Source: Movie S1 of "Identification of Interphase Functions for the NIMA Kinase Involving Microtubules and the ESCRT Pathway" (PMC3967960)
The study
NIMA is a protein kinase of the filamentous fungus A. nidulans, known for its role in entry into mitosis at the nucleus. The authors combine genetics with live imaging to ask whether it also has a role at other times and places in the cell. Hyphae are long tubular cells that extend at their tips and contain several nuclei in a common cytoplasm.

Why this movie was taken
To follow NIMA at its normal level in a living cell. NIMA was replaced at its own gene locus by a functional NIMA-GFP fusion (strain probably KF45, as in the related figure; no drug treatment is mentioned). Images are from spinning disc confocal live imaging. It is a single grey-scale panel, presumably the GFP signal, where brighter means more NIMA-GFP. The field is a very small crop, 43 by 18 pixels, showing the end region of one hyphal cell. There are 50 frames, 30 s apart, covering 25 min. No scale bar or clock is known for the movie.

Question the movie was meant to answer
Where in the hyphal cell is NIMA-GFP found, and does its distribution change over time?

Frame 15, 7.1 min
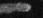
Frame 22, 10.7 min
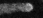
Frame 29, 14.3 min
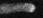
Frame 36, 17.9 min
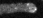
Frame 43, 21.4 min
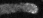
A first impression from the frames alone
One-sided NIMA loading begins before the tip curves and then persists. Seen: strong NIMA spots or streaks occupy this shoulder at 7.1, 7.7 and 8.2 min, while the hypha is still nearly straight. From 12.8 min the shoulder is usually the more heavily loaded one, and the cell end curves increasingly that way up to 25.0 min. The early loading is not exclusive, because the opposite shoulder is stronger at 11.7 min. Inference: NIMA may mark or promote the next growth direction. It could equally report microtubules or secretion that are already biased. The possible lead time of several minutes makes this testable, but this is one cell and one turn.

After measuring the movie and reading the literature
NIMA gathers on the inside of a turn
In the one turning fungal thread filmed, the kinase NIMA settled on the inner side of the tip at about the time the turn began; an earlier lasting bias was not found, and the film is too coarse to say which came first.

The order of events cannot be settled here: this is one cell, one turn, and a tip eight pixels wide. What can be seen is that NIMA sits on the inner side of that turn.

A hypha extends from a small zone at its apex and turns when that zone moves sideways. The first reader proposed that NIMA loads one shoulder minutes before the turn. I compared the two halves of the tip about its own midline. From 12.2 min on, the inner shoulder is brighter in 26 of 26 frames, by an index of 0.082 ± 0.007. Uniform curved shapes give at most 0.016. Simulated hyphae whose NIMA cap simply points along the growth direction never reach the real value (0 of 66).

Earlier, the evidence is weak. Streaks at 8.2 and 8.7 min do lie on that shoulder, but 7.1 and 7.7 min score about zero or the other way, and the upper shoulder is clearly brighter at 2.6 min. A lasting bias of the later strength from 8 min would have left a higher early mean in all 66 simulations. Weak or intermittent early loading is not excluded.

The growth direction steps at 11.0-11.5 min and the NIMA bias at 12.0 min. Outline fits put the bend at 13.0-14.2 min, which would allow NIMA to lead by 1-2 min. My first confidence interval for the lead was too narrow: in 16 of 66 simulations with a true four-minute lead, the same method gave a value as low as the real one. The lead is therefore neither shown nor ruled out.

The best reading, an inference, is that NIMA belongs to or follows the growth zone. In A. nidulans the Spitzenkörper moves to the inner side of a turn, with more microtubule signal outside (PMC11288418). NIMA matches the first. The source authors also report that it reaches tips without microtubules. Against simple following, NIMA lies further inward than the growth axis (0.069-0.076).

The source paper's Fig 5 shows a dome and an axial profile; sidedness is not analysed there or in Fig S4. None of the five other movies can test a repeat. A plant NIMA relative stabilises the direction of rhizoid growth, so a role is plausible but untested. What is left as new is a single instance of NIMA on the inner side of a turn. Two-colour imaging with a Spitzenkörper marker over many turns, and acute loss of NIMA, would test it.

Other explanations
1. NIMA predicts or steers the turn. FOR: streaks at 8.2 and 8.7 min; later outline hinges; bias inward of the growth axis; excess NIMA makes extra growth axes (Fig 6). AGAINST: early mean near zero, with opposite-side spots; a lasting full-strength bias from 8 min is excluded (0 of 66). A lead of 1-2 min, or a weak or intermittent early bias, is not excluded. About 15%.
2. Microtubule plus-end readout. FOR: ectopic NIMA rides plus ends with EB1 and runs around the tip (Fig 7; S2, S4). AGAINST: in turning A. nidulans hyphae bulk microtubule signal is higher on the outer side; endogenous tip NIMA persists in benomyl. Benomyl results are for tip arrival, not sidedness, and plus ends may differ from bulk microtubules. About 10%.
3. Geometry or optics. FOR: 43 x 18 px crop, one colour, possible tilt in z. AGAINST: mask null at most 0.016, aligned-cap null maximum 0.064 against 0.083. About 10%.
4. Chance spots only. Fits frames 1-24, but 0 of 66 aligned, jittered simulations gave 26 of 26. Below 2% for frames 25-50.

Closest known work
PMC11288418 (opened) is nearest: in turning A. nidulans hyphae it states that polarity markers and Spitzenkörper shift before direction changes, and shows the Spitzenkörper inside and more microtubule signal outside. Same: species and inner-side shift. Left as new: NIMA itself, in one turn.
PMC4371639 (opened): Candida tips; polarity complexes skew with turning, and Spitzenkörper position is not an absolute predictor of direction.
PMC9272829 (opened): Marchantia MpNEK1 stabilises rhizoid growth direction through microtubule depolymerisation in the apical dome. Same kinase family; plant, loss of function.
PMC3967960 (source, opened): NIMA at tips, no sidedness found.
PMC8999480 (opened): NIMA review; passages returned cite a polarity role, no turning.
PMC12125575 (abstract only). PMC2174190 and PMC4673053 (TeaA/TeaR) not available.

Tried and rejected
Bootstrap lead interval of a check: too narrow, because whole-movie simulations give far wider ranges. The first simulation had a weaker bias than the real movie (late median 0.056-0.058), so it was repeated at matched strength (0.092-0.094 against 0.083; its early scatter, 0.073-0.076, exceeds the real 0.053, so its timing ranges may be somewhat pessimistic).
Lagged correlations: the raw one is dominated by the shared trend; detrended with turning speed it peaks at +0.49 at lag −6 frames (asymmetry after turning) and reaches −0.37 at zero; no consistent positive lead.
No frame memory at lag 1 in frames 1-24 (−0.07), but +0.44 at lag 3, unexplained in 24 frames.
Hinge fits to asymmetry spanned about 3-22 min. Per-frame crescent angle too noisy. One literature search returned nothing relevant.

